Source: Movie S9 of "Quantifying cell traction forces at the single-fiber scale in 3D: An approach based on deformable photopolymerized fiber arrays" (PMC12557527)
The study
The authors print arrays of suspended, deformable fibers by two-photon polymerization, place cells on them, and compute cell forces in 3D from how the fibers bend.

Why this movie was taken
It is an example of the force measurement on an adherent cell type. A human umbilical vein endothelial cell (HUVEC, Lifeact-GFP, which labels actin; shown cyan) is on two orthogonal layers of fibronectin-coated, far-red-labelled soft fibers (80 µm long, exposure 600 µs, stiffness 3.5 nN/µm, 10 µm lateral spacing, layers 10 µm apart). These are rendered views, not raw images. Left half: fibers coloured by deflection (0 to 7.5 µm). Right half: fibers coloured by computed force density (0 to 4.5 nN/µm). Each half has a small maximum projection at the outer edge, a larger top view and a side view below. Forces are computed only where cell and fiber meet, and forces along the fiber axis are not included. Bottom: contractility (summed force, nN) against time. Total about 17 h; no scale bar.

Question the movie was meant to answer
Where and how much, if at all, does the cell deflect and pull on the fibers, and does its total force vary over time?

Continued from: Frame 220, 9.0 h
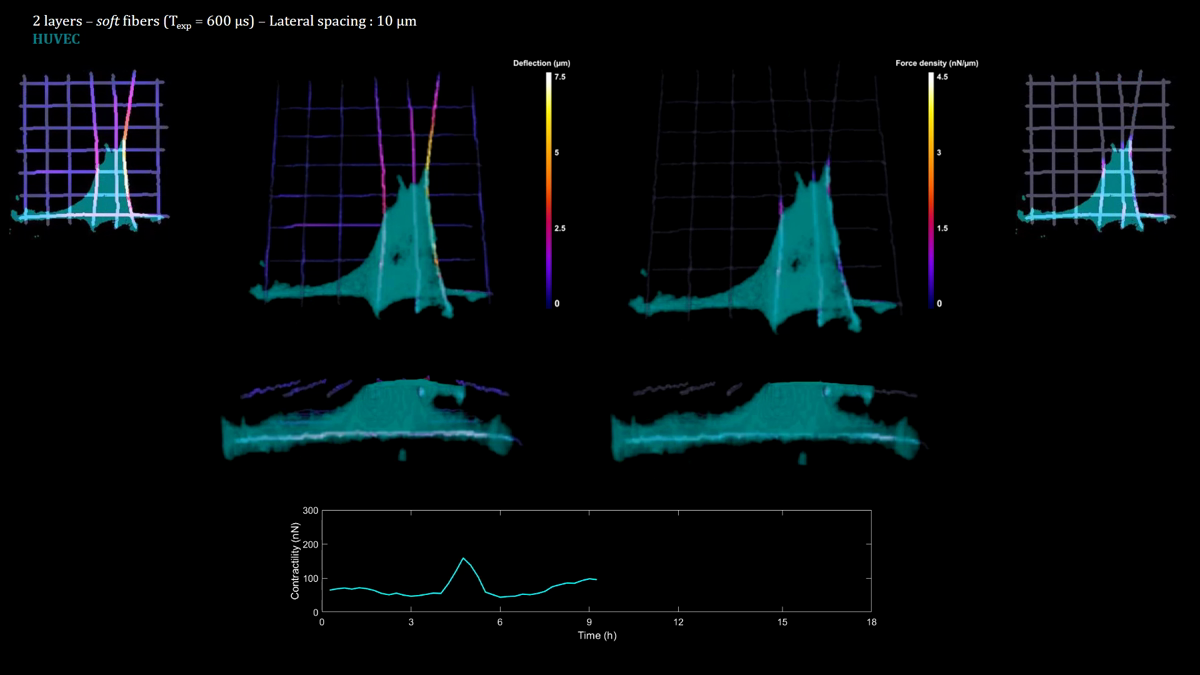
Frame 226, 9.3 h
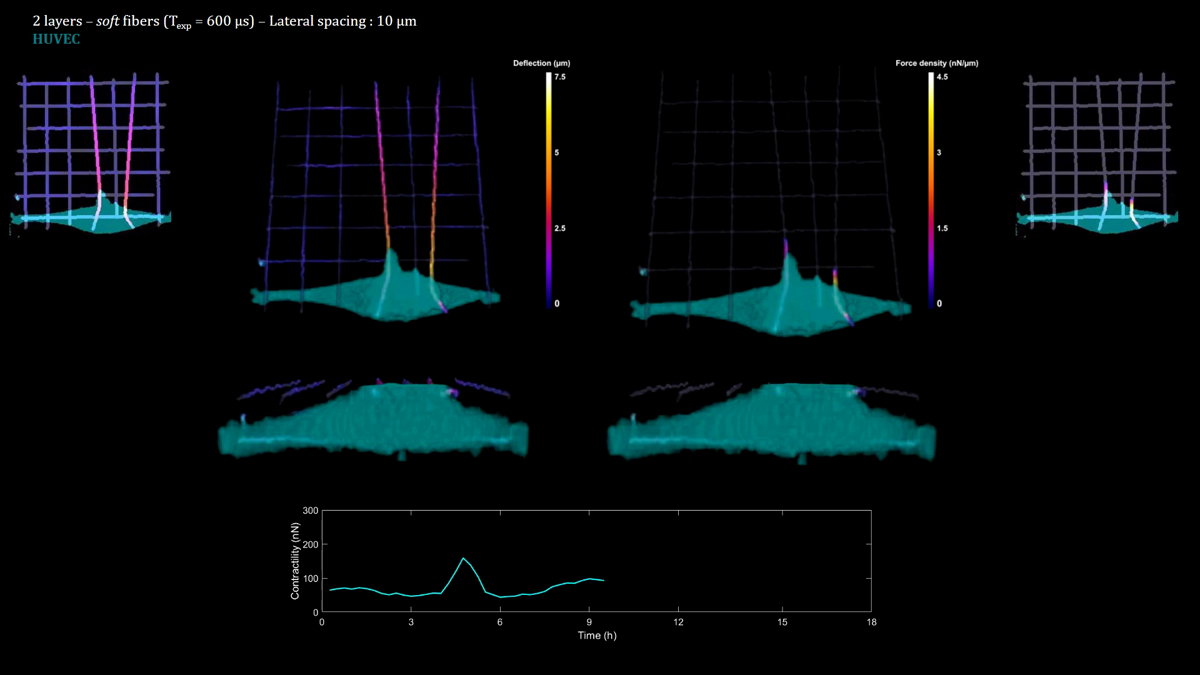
The endothelial cell completes its transfer to the lower layer, drawing its body off the upper fibers until it lies as a spindle along the lower edge fiber. Its far edge retreats another 20–25 µm, leaving only short points on the second to fourth upper fibers. The sheet's perforation has closed and the body fills the space between layers, so the withdrawn material was probably packed here.

The lower edge fiber loses most of its bend, as expected now that the body sits over it rather than pulling from one side. The spindle may still pull along this fiber, but that would go uncounted.

The cell keeps pinching the second and fourth fibers, bent by roughly 5 and 4 µm where they emerge, while the third stays nearly straight. Force density on the second reaches about 3–4 nN/µm, probably because its grip is now short and close to the fiber's anchored end, where bending takes more force. Contractility therefore slips only slightly, to about 90–95 nN: fewer contacts carry nearly the same countable load.

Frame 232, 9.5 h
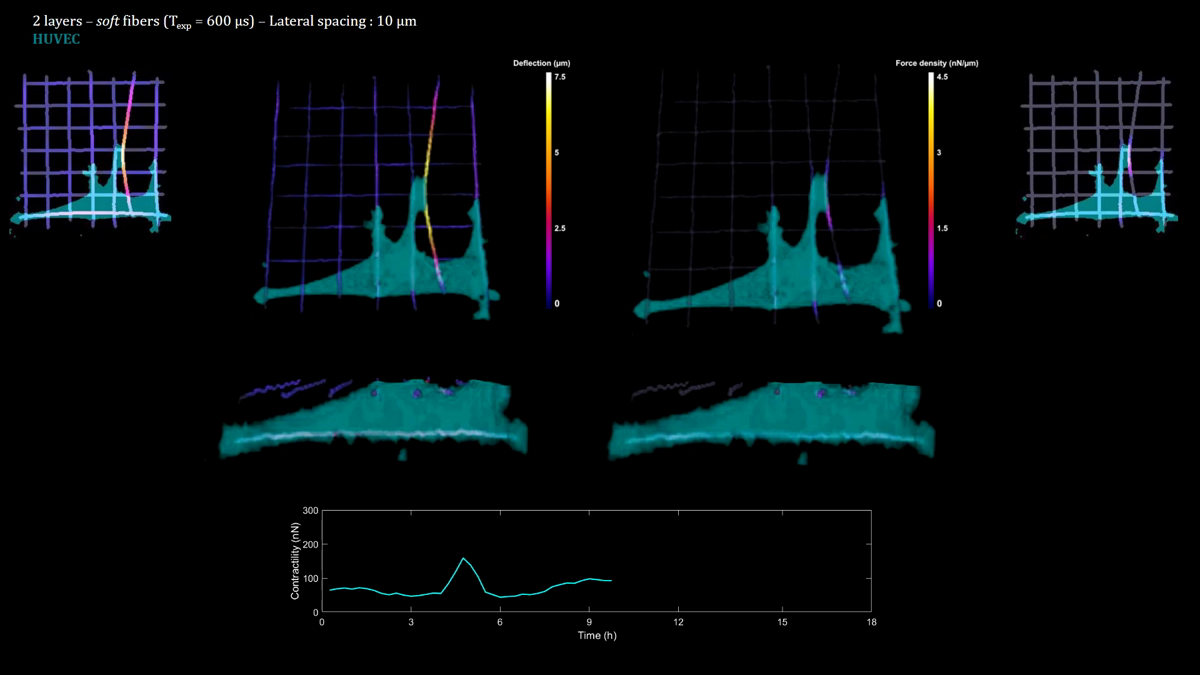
The endothelial cell reverses its withdrawal from the upper layer, sending out three fiber-guided arms while keeping its long base on the lower edge fiber. Within one interval it advances roughly 25–30 µm along the third and outermost fibers and less along the fourth, so its retreat into the lower layer was brief. The bulky spindle thins as the arms grow, which suggests its material was redeployed. The inward-curved edges between the arms fit tension between anchored tips.

The third-fiber arm reaches across to the second fiber and holds it bent by about 5–6 µm, at only about 1–1.5 nN/µm. A grip nearer mid-span needs less force for the same bend. The fourth fiber straightens although the cell still covers it, so attachment alone does not mean lateral pull.

The lower edge fiber regains deflection, probably drawn toward the new arms. Contractility stays near 90 nN, so load is redistributed; the arms' reaction along the upper fibers goes uncounted.

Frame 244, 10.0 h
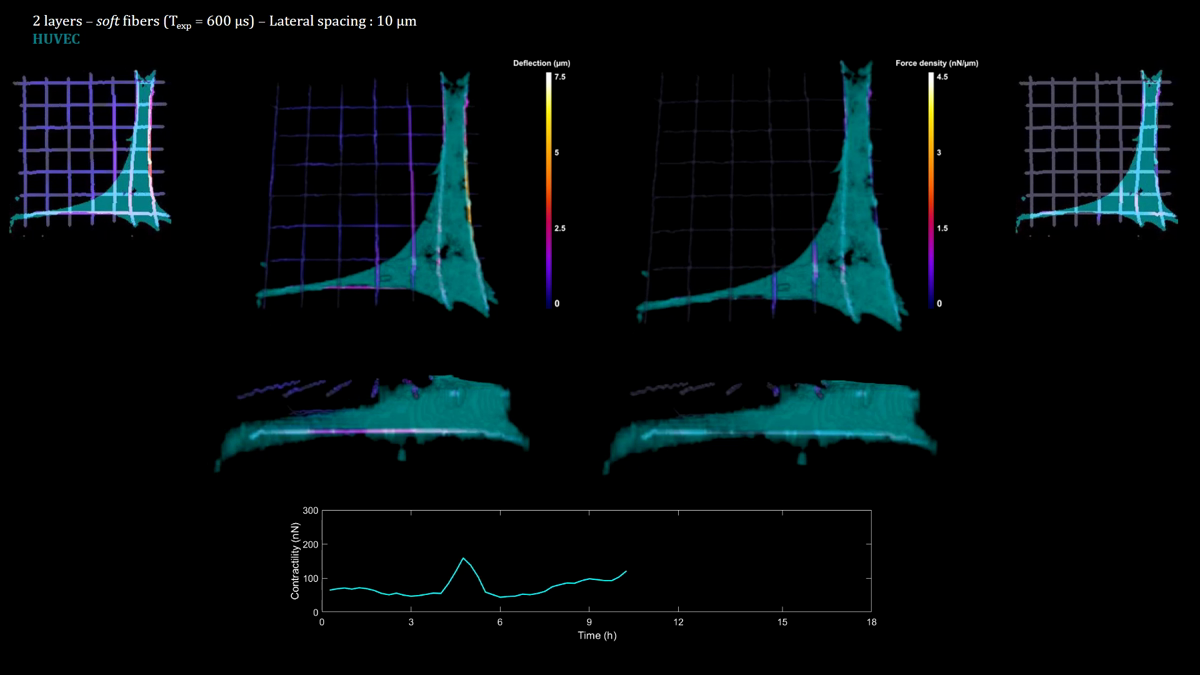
The endothelial cell resolves its three competing arms into one dominant front, a broad sheet between the second and outermost upper fibers. By 9.8 h it has withdrawn from the third fiber's far half, narrowed its fourth-fiber arm to a thin strand, and advanced roughly 30 µm or more along the outer pair. By 10.0 h that strand is gone, the front forks at the far ends, and the lower-layer base thins to a long tail. Probably tension and limited membrane favour the arm with two adhesive lines.

The cell now pulls on the outermost fiber, bending it inward by about 5 µm, and the second fiber loses its earlier strong bend. The sheet's perforation opens near the lower layer, perhaps because it is stretched.

Contractility climbs from about 90 to 120 nN while visible force density mostly stays below 1.5 nN/µm. Many modest pulls along a long grip can add up, although stronger myosin tension may contribute.

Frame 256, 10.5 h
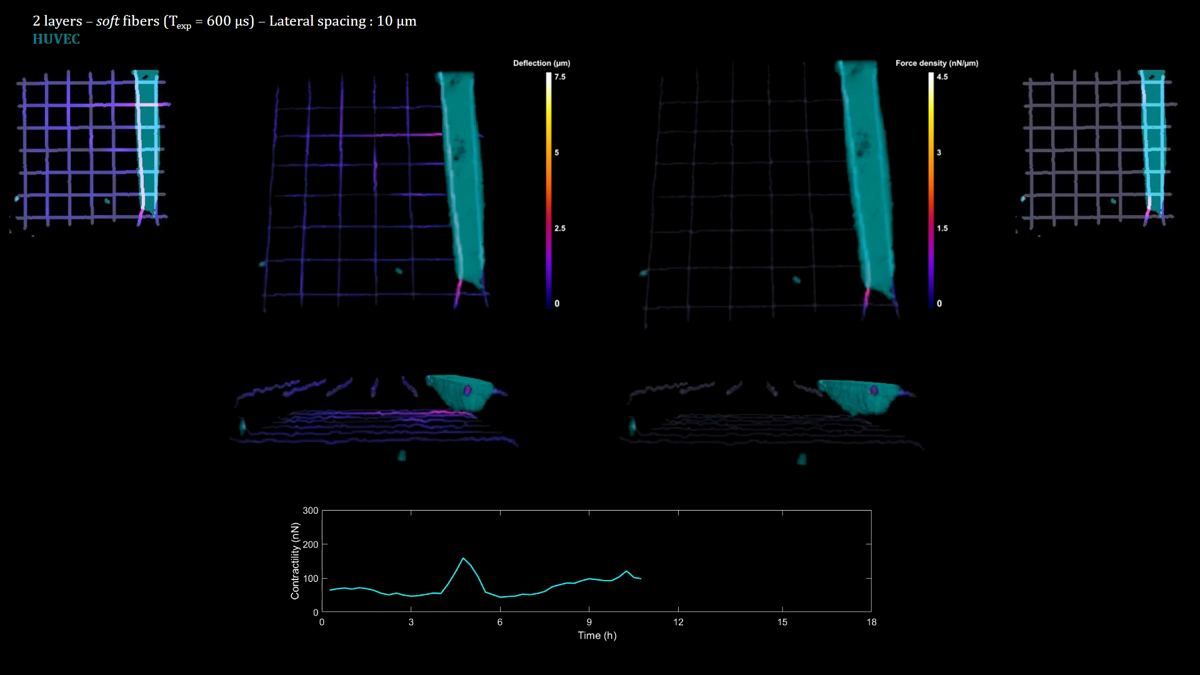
The endothelial cell gives up its tail on the lower edge fiber and again bridges its original pair of upper fibers, the second and outermost. By 10.2 h it has released the third and fourth fibers and peeled off the middle of the tail while its tip still holds. That grip bends the lower fiber by about 5–6 µm, with force density reaching roughly 4 nN/µm near the tip. By 10.5 h the tail is gone and the fiber has straightened, so the concentrated load probably broke the last adhesions and tension pulled the tail in.

Contractility falls from 120 to just over 100 nN before this detachment, then only to just under 100 nN. The pair is still pinched together, the second fiber carrying about 1.5–2 nN/µm where it emerges. This total exceeds the initial 65–70 nN on the same pair, which suggests higher tension. However, the body sags to the lower layer, where another fiber toward the far end is bent by roughly 2–3 µm beside it, so a new contact may contribute.

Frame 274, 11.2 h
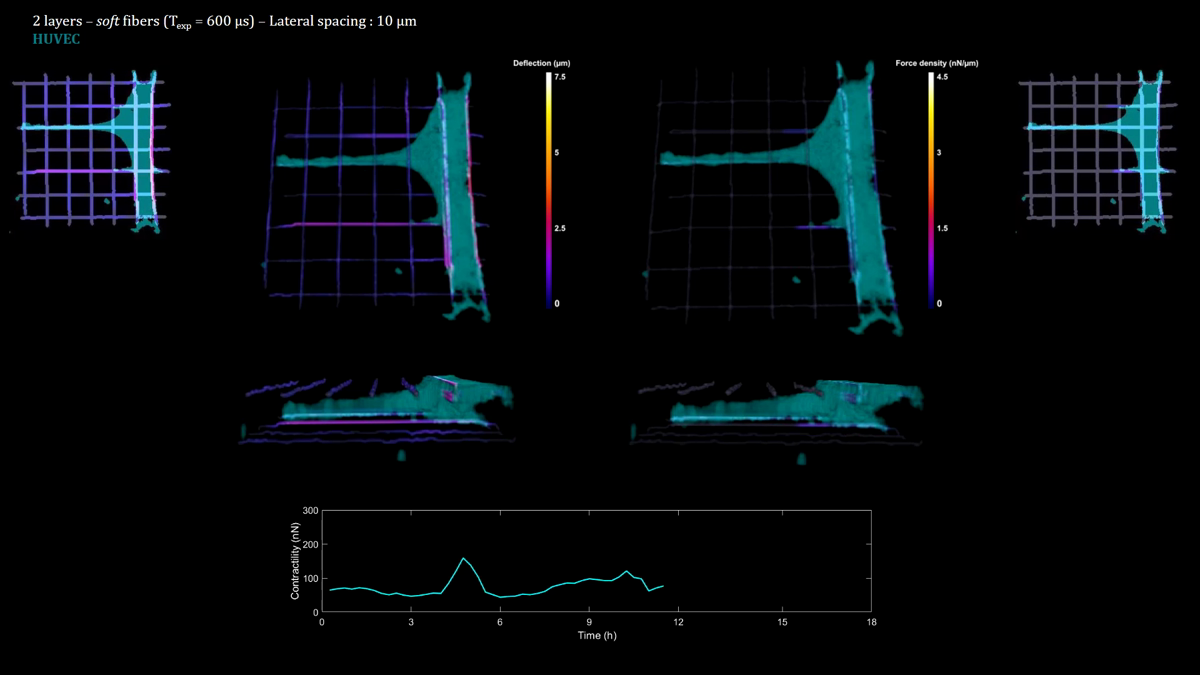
The endothelial cell loses grip and tension, then respreads at right angles and regains a 3D foothold. By 10.7 h contractility drops from about 100 to 60 nN as the near end retreats by some 15 µm and the edges become lobed, probably blebs or ruffles. The previously bent lower fiber also straightens, consistent with that contact having contributed to the total.

By 11.0 h the sagging body has sent a knobbly arm some 30 µm along a different lower fiber, while a ragged sheet reclaims the outermost fiber. By 11.2 h the arm has thinned and reached the opposite end, the sheet covers both upper fibers, and a small second contact bends another lower fiber by about 2.5 µm.

Inward-curved webs between arm and body suggest tension, and the upper pair is bent by about 3 µm, yet contractility recovers only to about 75 nN. The grip is probably still maturing, and the arm's pull along its fiber goes uncounted.

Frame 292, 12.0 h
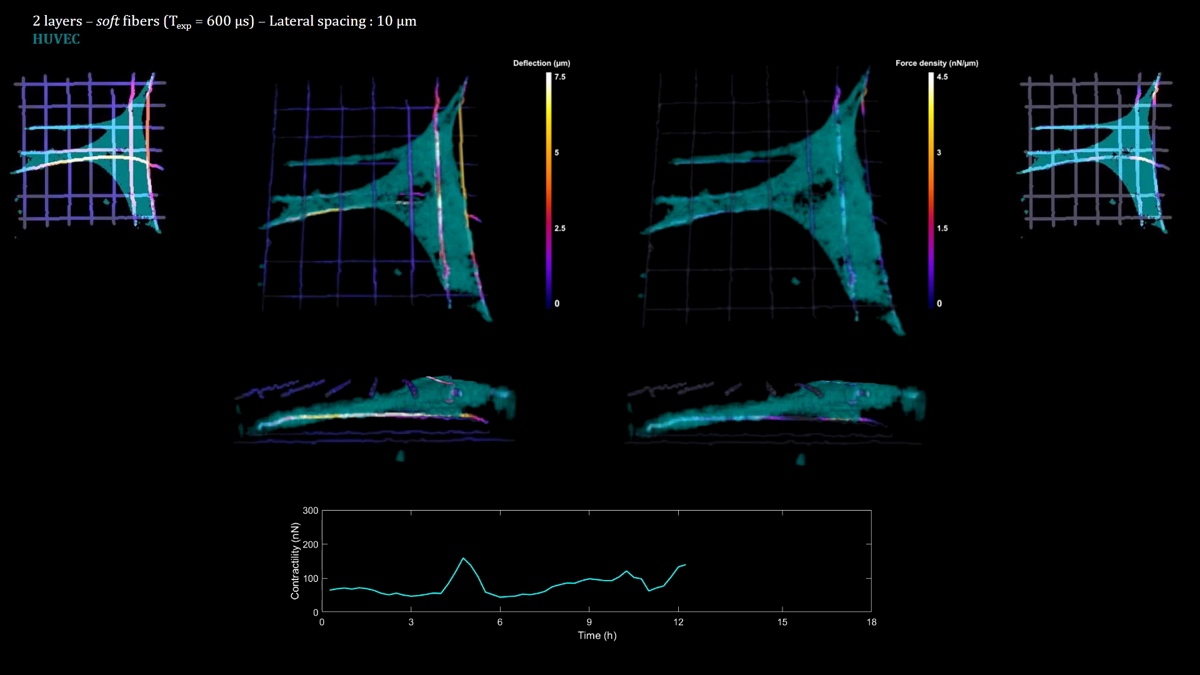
The endothelial cell turns its tentative second foothold into its main lower-layer anchor and enters a second contractile burst. By 11.5 h the small contact has become a short arm, already bending its fiber several micrometres toward the first arm; by 11.7 h it reaches the fiber's end. By 12.0 h it is a broad sheet with a forked tip on two neighbouring lower fibers, while the first arm thins to a strand. Probably the better-anchored arm wins the shared membrane and tension, as with the two-fiber front at 10 h.

Contractility climbs from about 75 to 140 nN, near the earlier 160 nN peak, supporting a maturing grip. Now the lower fiber bends by 7 µm or more and the outermost by about 5 µm. The second upper fiber is also rendered as bent by about 7 µm, but it moves sideways by only 1–2 µm, so most of that would be vertical and may be a tracking error. Stronger myosin tension is still likely, with crosswise pull adding countable force.

At the upper pair's far end the cell narrows to a point, and force density reaches about 1.5–3 nN/µm, probably on its few remaining adhesions. Holes opening in the body fit a stretched sheet.

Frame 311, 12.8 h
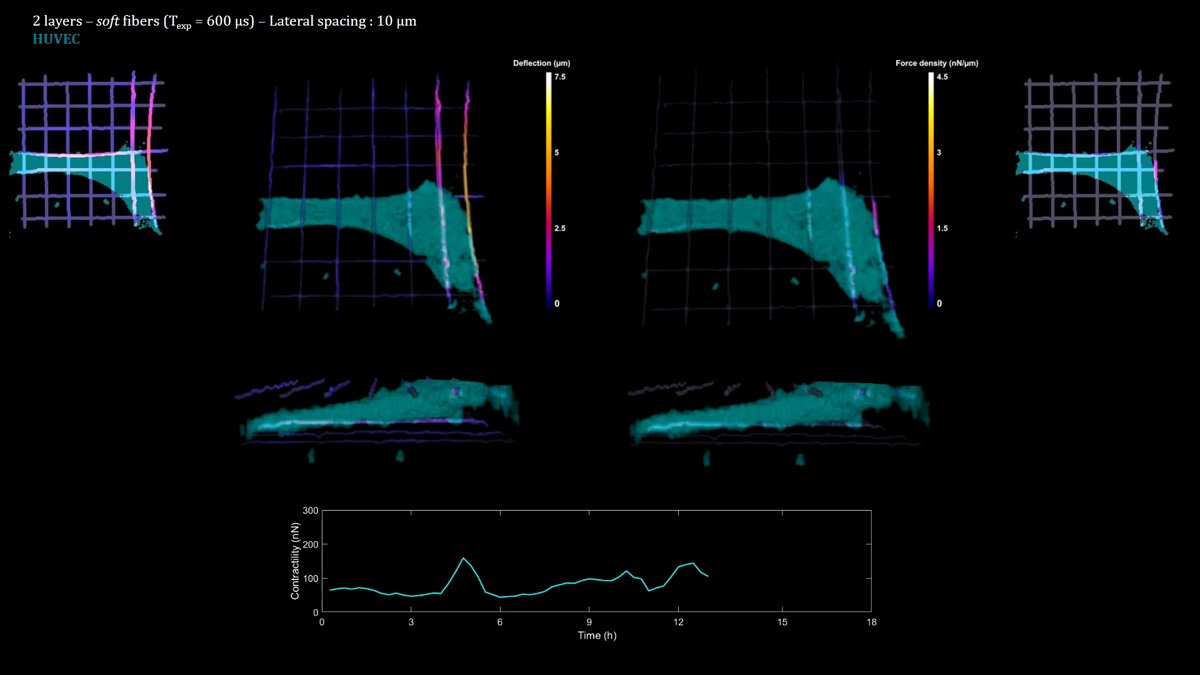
The endothelial cell ends its second burst by losing grip in sequence, and consolidates into a lower-layer arm joined to one end of the upper pair. By 12.2 h it has withdrawn the thin first arm, yet contractility edges up to about 145 nN, so that strand carried little countable load. The third and fourth upper fibers appear displaced by about 2 µm, but evenly along their length and with no sideways bend, so this is probably a tracking error rather than a pull by the cell.

By 12.5 h contractility falls to about 120 nN while the far end still holds. The lower fiber's concentrated load, previously about 2.5–3 nN/µm near the outermost upper fiber, fades, so probably those adhesions slipped or local tension eased first. By 12.8 h the far end has retreated by 30 µm or more and the total is about 105 nN.

The body's holes have closed, as expected if the sheet relaxed and thickened. The arm is now an even band between two lower fibers, which it pinches modestly together. The outermost fiber stays bent by about 4–5 µm, at roughly 1.5–2 nN/µm where it emerges, so tension persists.

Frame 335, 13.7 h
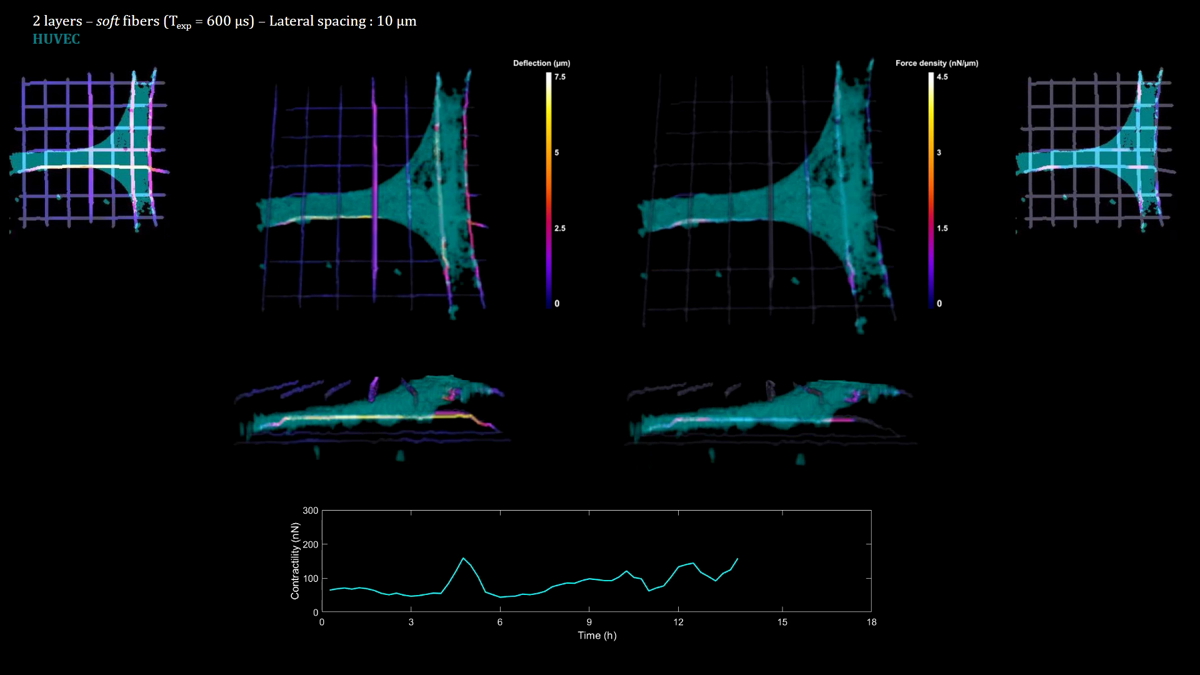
The endothelial cell rebuilds its three-way anchorage and enters a third contractile burst. Contractility first slips to just over 90 nN as a narrow arm re-extends along the outermost fiber, bending it by about 5–6 µm. By 13.3 h this arm reaches the far end and widens onto the second fiber, and a full-length T-shaped sheet with inward-curved edges follows. Contractility then climbs to about 160 nN, matching the first peak.

The cell also changes which fibers bear the load. In the lower arm, the fiber nearer the far end straightens while its partner bends toward the far end by about 6–7 µm, probably because the sheet now pulls from that side. The outermost upper fiber relaxes to about 2.5–3 µm. The second is rendered at about 5–6 µm, but its sideways bend is under 2 µm, so the rest would be vertical or misjudged.

New holes open, as at 12 h, again suggesting a taut sheet. Two bursts now coincide with this geometry, although stronger myosin tension probably contributes. The fourth fiber's uniform shift without force density may be a tracking error, as may the isolated high force on a lower fiber's end at 13.5 h, beside actin-positive debris rather than the cell.

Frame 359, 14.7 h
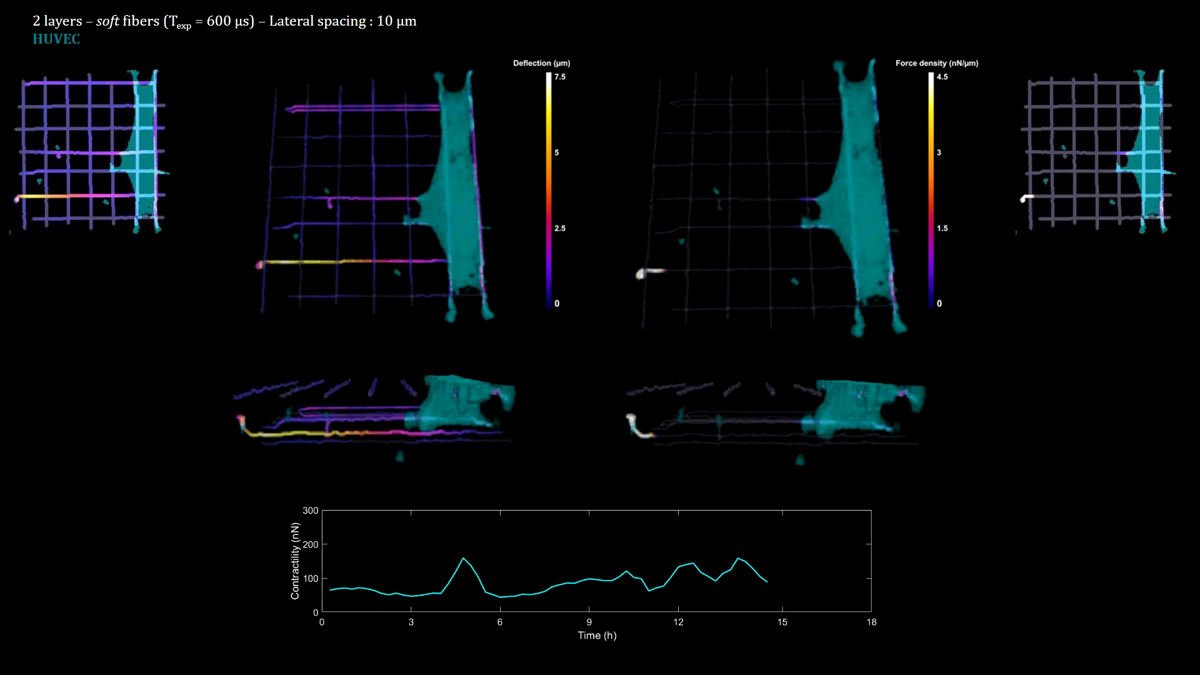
The endothelial cell ends its third burst by losing its lower-layer arm, folding back into a full-length bridge on the second and outermost upper fibers. Contractility eases from about 160 to 130 nN by 14.2 h while the arm still reaches its end and pinches both lower fibers, so tension again drops before detachment, as at 5 h. By 14.6 h the arm has let go of one fiber near its tip, leaving a thin tail on the other, with the total at about 105 nN. By 14.7 h that tail has withdrawn some 40 µm in one interval, which suggests sudden adhesion failure and recoil.

A short two-pronged stub still holds the lower pair at low force. The body is thicker and its holes have closed, probably as the sheet relaxed and took up arm material. The remaining 85–90 nN still exceeds the initial level on this upper pair.

The high force appearing intermittently on a cell-free lower fiber is probably a tracking error. The fourth fiber's shift also vanished, supporting that reading.

